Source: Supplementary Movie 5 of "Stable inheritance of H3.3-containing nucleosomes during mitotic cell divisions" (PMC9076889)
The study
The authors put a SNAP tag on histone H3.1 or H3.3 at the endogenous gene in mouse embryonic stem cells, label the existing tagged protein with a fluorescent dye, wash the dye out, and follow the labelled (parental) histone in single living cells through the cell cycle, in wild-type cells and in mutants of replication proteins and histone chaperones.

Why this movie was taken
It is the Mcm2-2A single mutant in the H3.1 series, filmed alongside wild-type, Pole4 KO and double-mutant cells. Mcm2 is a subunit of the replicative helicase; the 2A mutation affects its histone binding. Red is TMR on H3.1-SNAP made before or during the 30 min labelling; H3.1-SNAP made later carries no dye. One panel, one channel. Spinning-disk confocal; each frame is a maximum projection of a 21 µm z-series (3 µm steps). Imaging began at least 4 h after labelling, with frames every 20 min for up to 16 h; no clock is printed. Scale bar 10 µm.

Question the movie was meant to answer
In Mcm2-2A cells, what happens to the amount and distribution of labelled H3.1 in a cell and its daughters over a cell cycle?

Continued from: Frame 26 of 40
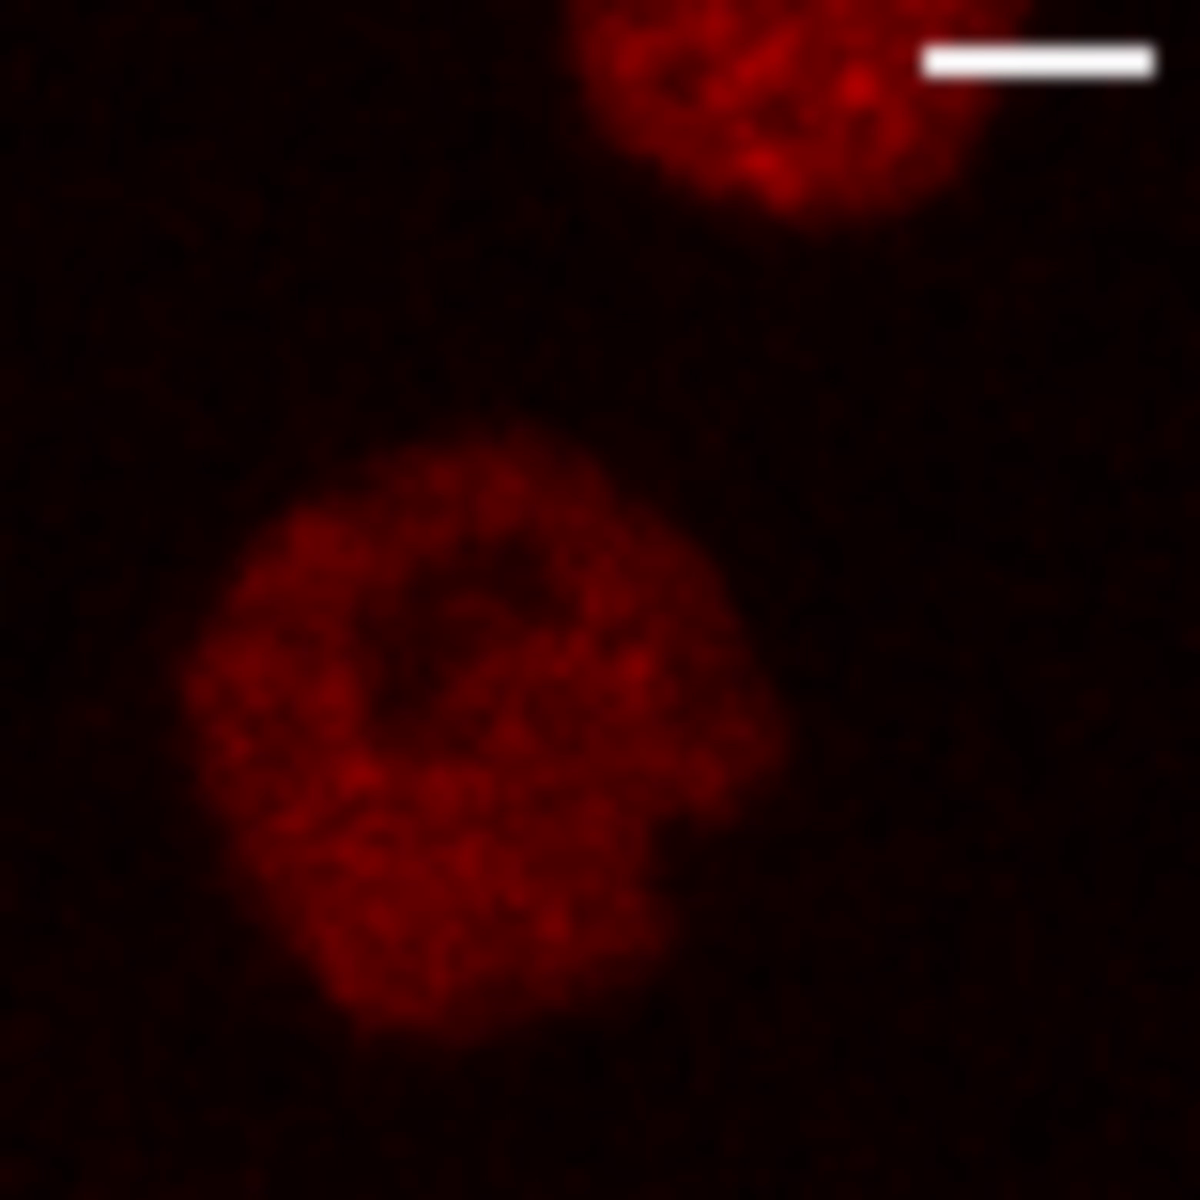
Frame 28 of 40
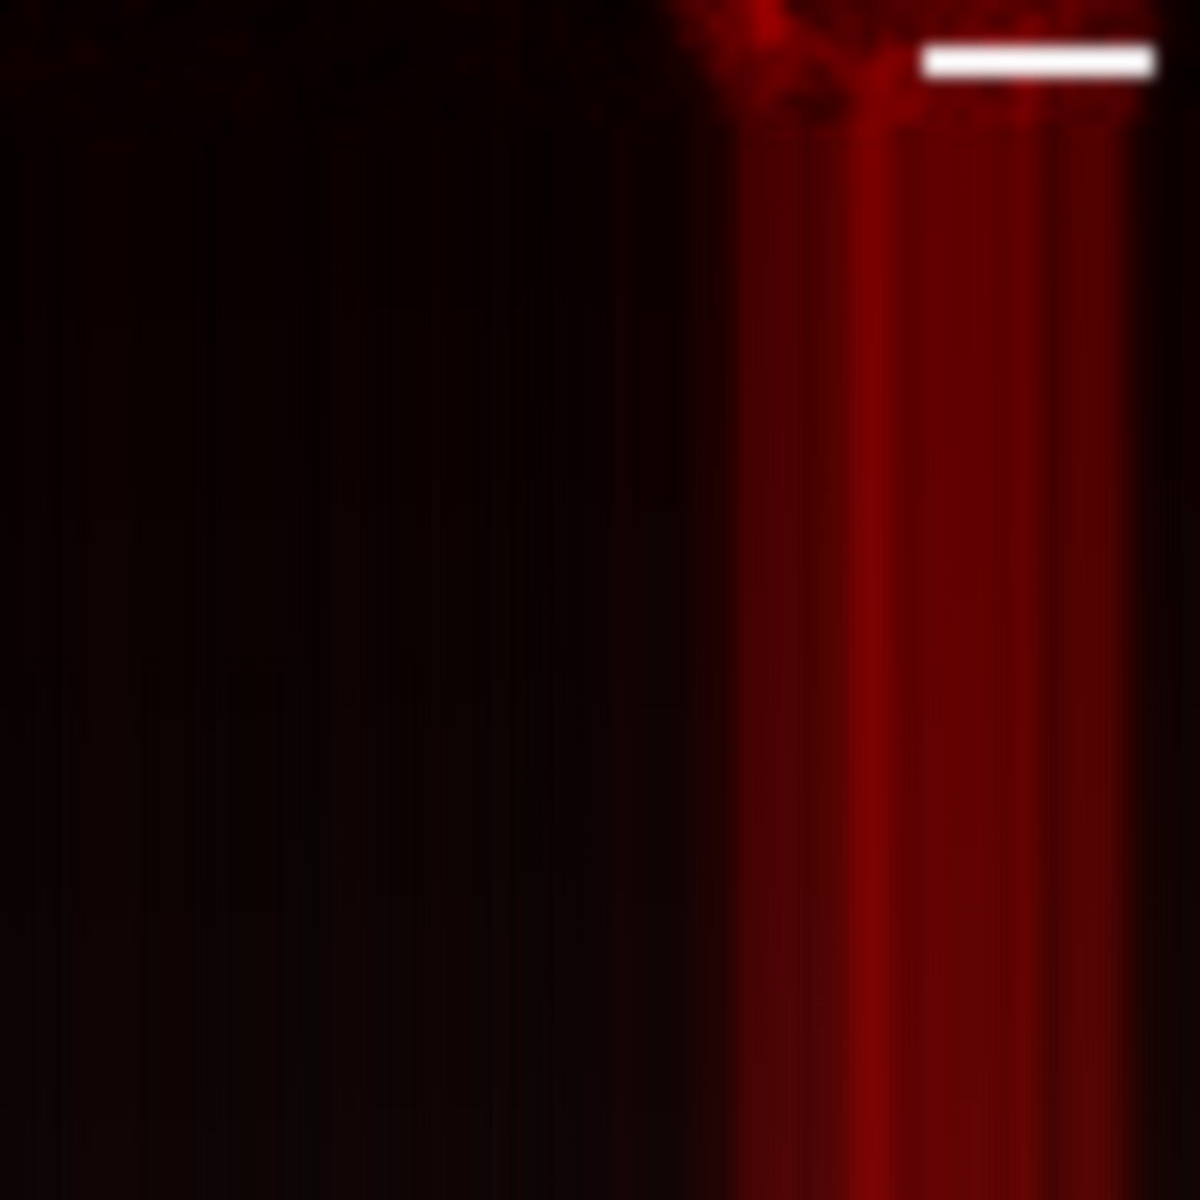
Up to 20 minutes ago the cell was still in interphase, holding its parental H3.1 in chromatin. Its state now is unknown, because most of this frame is stretched copies of edge pixels rather than image. The nucleus's absence is therefore not evidence of histone loss, death or departure, and the bands are not chromatin. Only a thin strip contains real TMR texture, and I cannot tell which nucleus it belongs to.

In the last usable view, the nuclear envelope was relaxing again: the sharp cleft opened into a wider, shallower notch while keeping roughly the same orientation, so deformation rather than rotation dominated. The nucleolar region again showed two dark areas with faint TMR between them, consistent with either two nucleoli or one overlain by chromatin. The cell and its neighbour shifted apart by a few micrometres, continuing their back-and-forth movement. Overall TMR was similar and no chromosomes had condensed, so the movie has not yet shown division or inheritance by daughters.

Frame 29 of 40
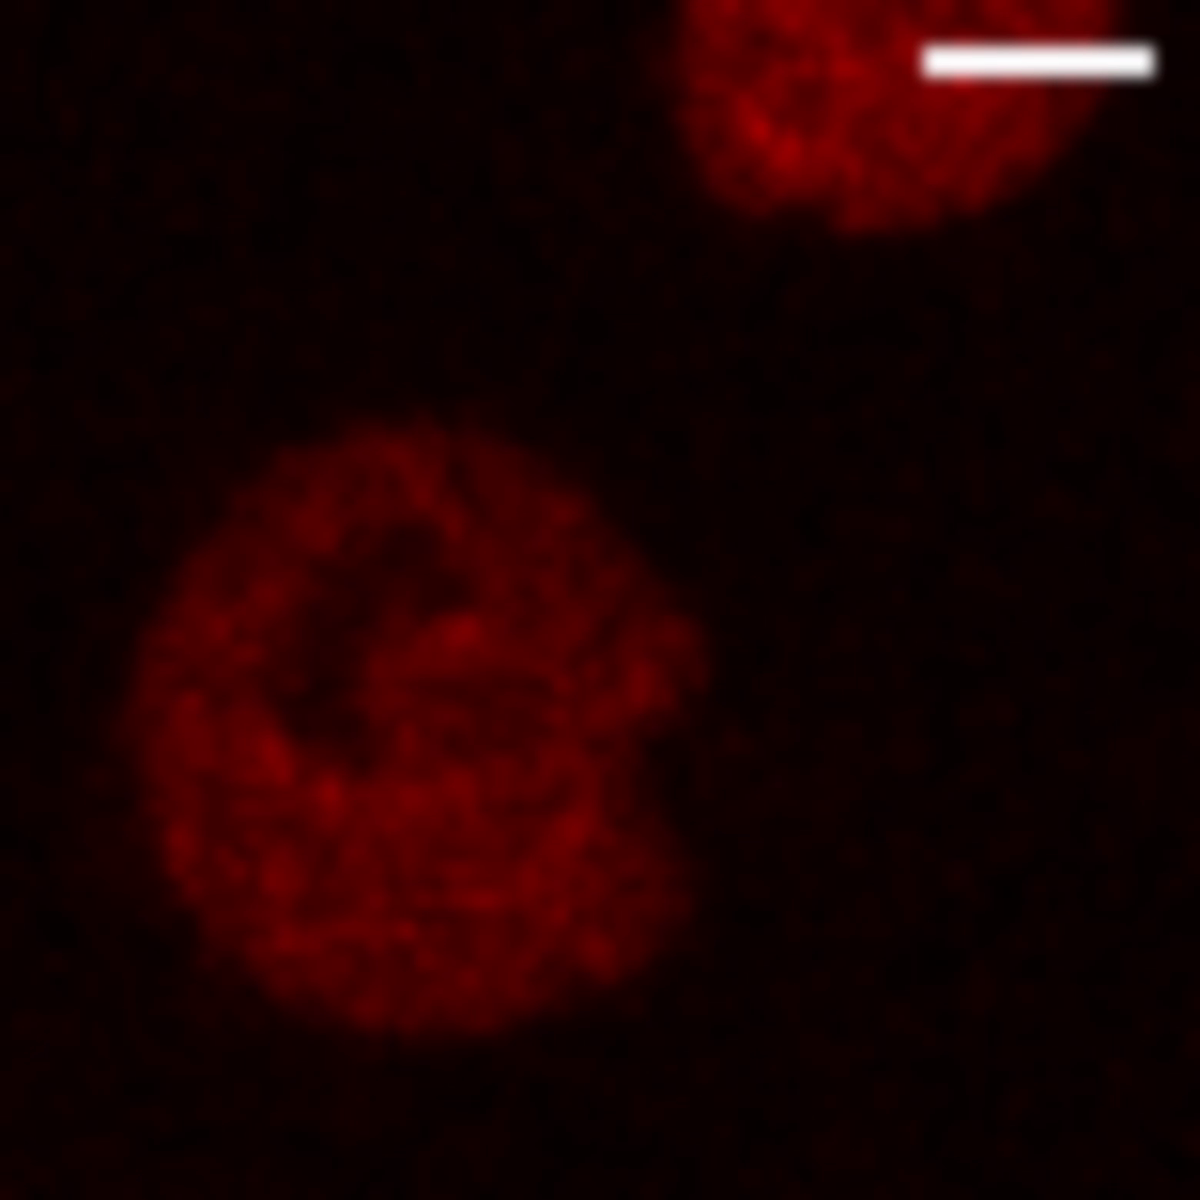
The cell is alive, still in interphase and still holding its parental H3.1 in chromatin. TMR fills the whole nucleus outside the presumed nucleolus, nearly as bright as in the last usable view, with no condensed chromosomes and no second daughter nucleus. The previous blank view was therefore an imaging failure, and the cell did not divide or lose its histone abruptly across it.

The nucleus has turned by about 20° over these 40 minutes, with notch and nucleolar region moving together, and the envelope has folded in again: the notch is a sharper, deeper cleft between two lobes, nearly 3 µm deep. The nucleus, about 25 by 27 µm, is clearly broader than at the start. Its projected area has grown by about half and TMR per area has dropped by more than a third, yet the signal summed over the nucleus is only about 7% lower. Most of the dimming is therefore spreading. Growth through S and G2 would fit, but flattening would also enlarge the projection, so this does not fix the cycle stage.

The nucleolar region is now one curved crescent around a tongue of TMR-marked chromatin, with brighter patches along its edge. That favours a single nucleolus folded around or partly covered by chromatin, although two touching nucleoli remain possible. The neighbour is also in interphase.

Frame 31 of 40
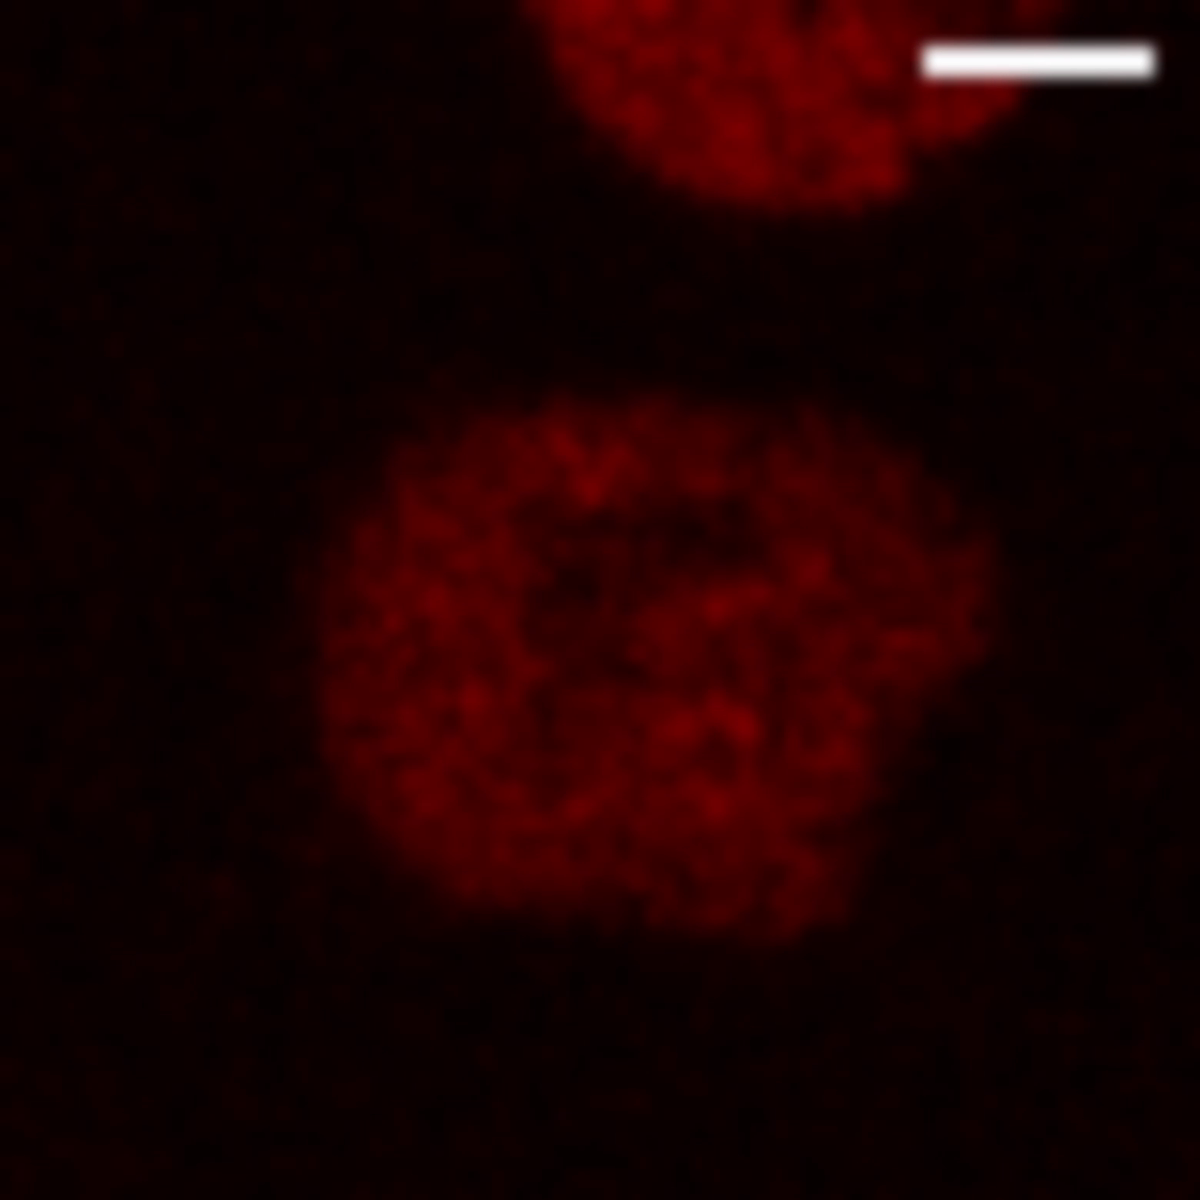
The cell swings back toward its neighbour and its nucleus stretches, still in interphase with parental H3.1 throughout its chromatin. The nucleus shifts only about 3 µm in the first 20 minutes, then about 8 µm in the next 20, while the neighbour moves the opposite way. The gap closes from roughly 13 to 8 µm, so drift is not the explanation.

The nucleus becomes an oval of about 29 by 24 µm as its notch opens into a broad, slanted concavity, probably under changing cytoskeletal load. The notch and nucleolar region turn together by perhaps 15°, and faint TMR again veils the nucleolus, which reshaping or tilt could explain.

TMR is a little dimmer again, and this is no longer only spreading: summed over the nucleus, the projected signal held level for about the first six hours and has since slipped to roughly 11% below the start. Steady bleaching alone would not begin so late, so partial loss of old H3.1 at forks is possible, but a projection of a flatter nucleus or slightly different focus could also lower the sum. Ten hours without division makes it likely that a normally cycling cell replicated for some of this time, apparently without wholesale loss, although the mutant's cycle timing is unknown here.

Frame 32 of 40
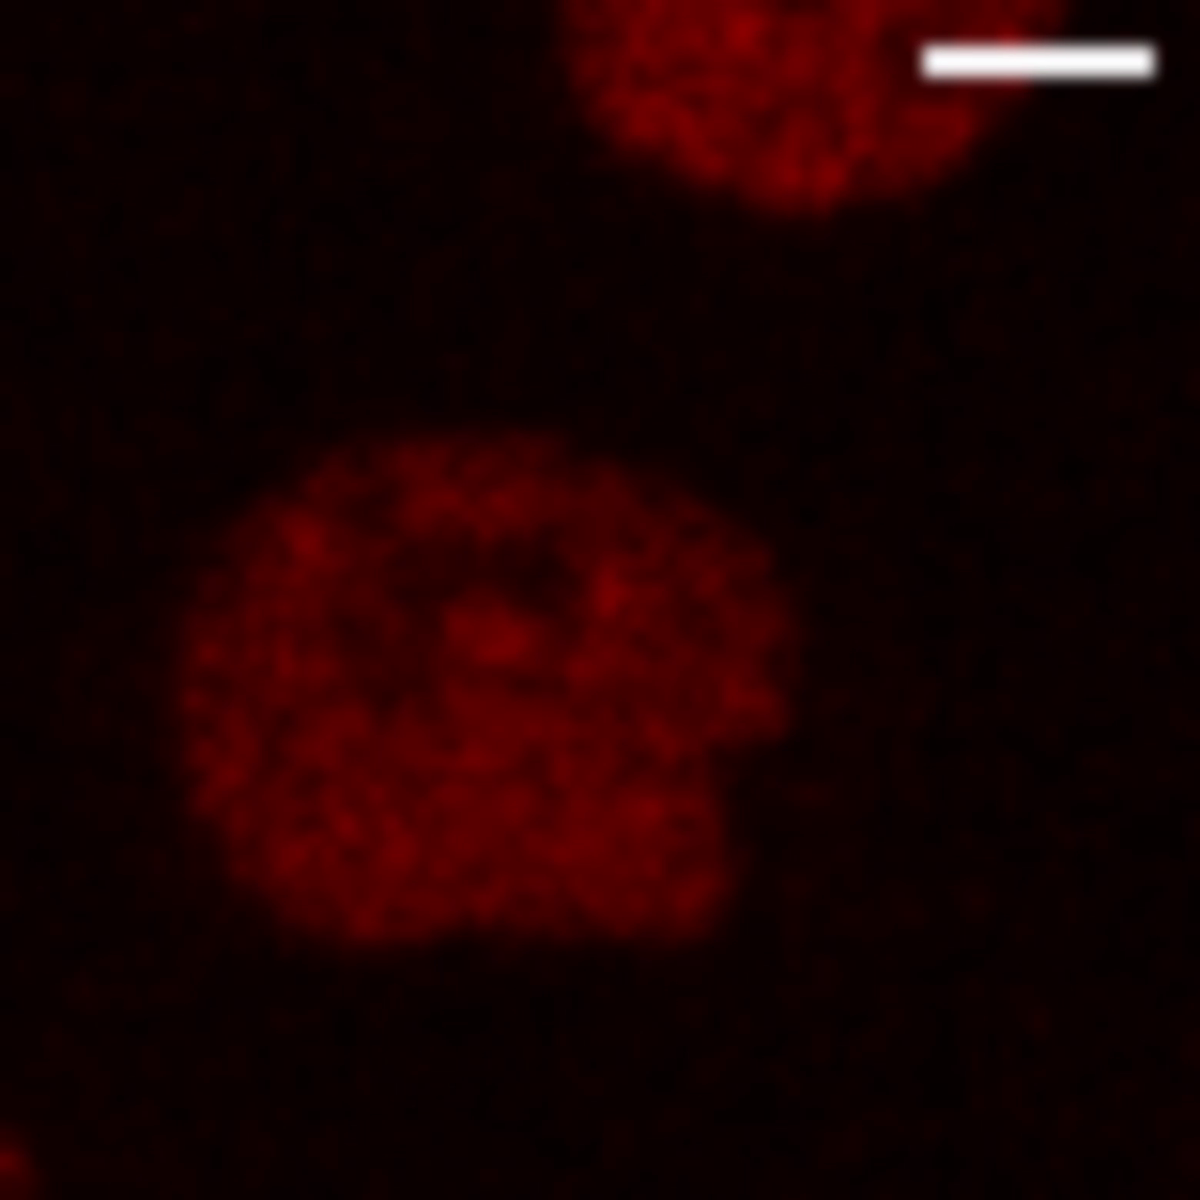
The cell reverses again and moves away from its neighbour, still in interphase with parental H3.1 throughout its chromatin. Its nucleus travels about 7 µm in 20 minutes, mostly sideways, while the neighbour stays almost still, so stage drift is not the cause. The gap reopens from about 8 to 11-12 µm, which continues the back-and-forth movement within the colony. The edge of another TMR-positive nucleus appears on the side the cell moves toward.

The nucleus also recoils from its stretch, shortening from about 29 to 26 µm as the slanted concavity sharpens into a step-like notch at nearly the same angle. This is therefore local deformation with little rotation, probably as cytoskeletal load shifts on the soft envelope. The presumed nucleolus again curves around a distinct patch of TMR-marked chromatin; its return suggests the earlier veiling was tilt or reshaping rather than lost structure.

Overall TMR is similar and no chromosomes have condensed, so there is still no visible histone loss or division.

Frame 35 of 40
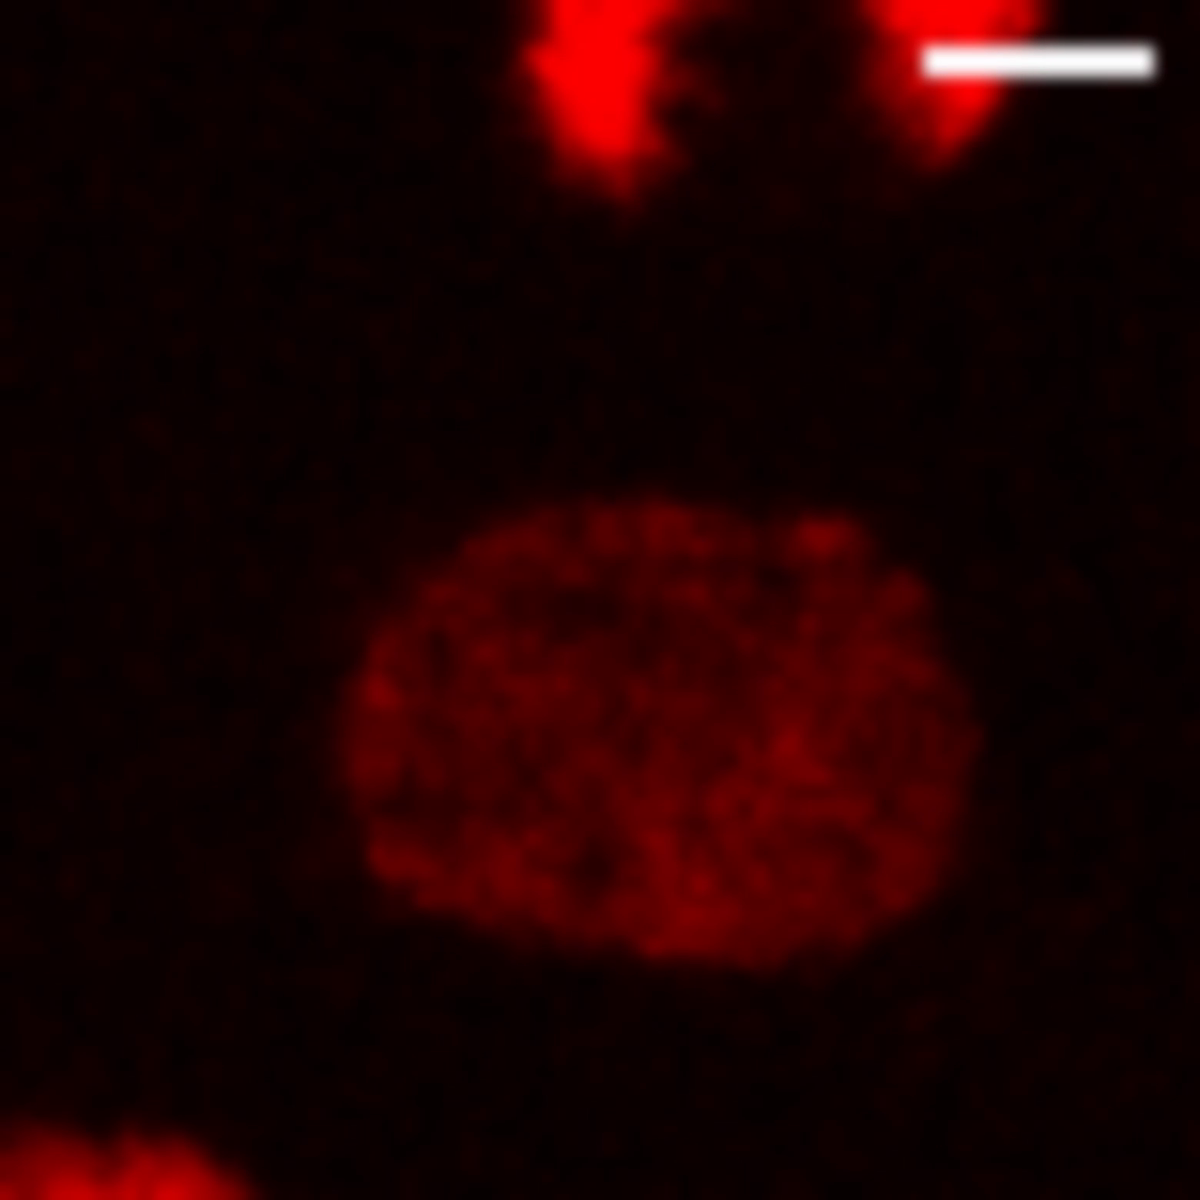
The neighbouring Mcm2-2A cell divides and carries parental H3.1 into both separating chromosome sets. Its chromatin turns coarse first, probably in prophase. Twenty minutes later it is intensely TMR-bright with a ragged edge, as condensed chromosomes would be, and now it is two bright masses about 15 µm apart, in late anaphase or telophase. No new dye is available, so the brightening reflects compaction of existing labelled histone. Both masses are cropped and partly saturated, so equal sharing cannot be judged. Because division came over two hours after the patchiness noted at frame 26, that was probably heterochromatin rather than prophase. A third cell, just entering view on the opposite side, is also bright and ragged-edged and may be in mitosis too, but too little of it shows to be sure.

The central cell has not divided and retains its labelled H3.1, with almost the same summed signal as an hour ago. Its nucleus stretches to about 30 µm, then relaxes to a smoother oval about 28 by 21 µm as the notch nearly disappears. The nucleolar region, clear 20 minutes ago, is now fragmented and veiled. This could be early prophase, but similar veiling has reversed before, and no chromosomes are distinct.

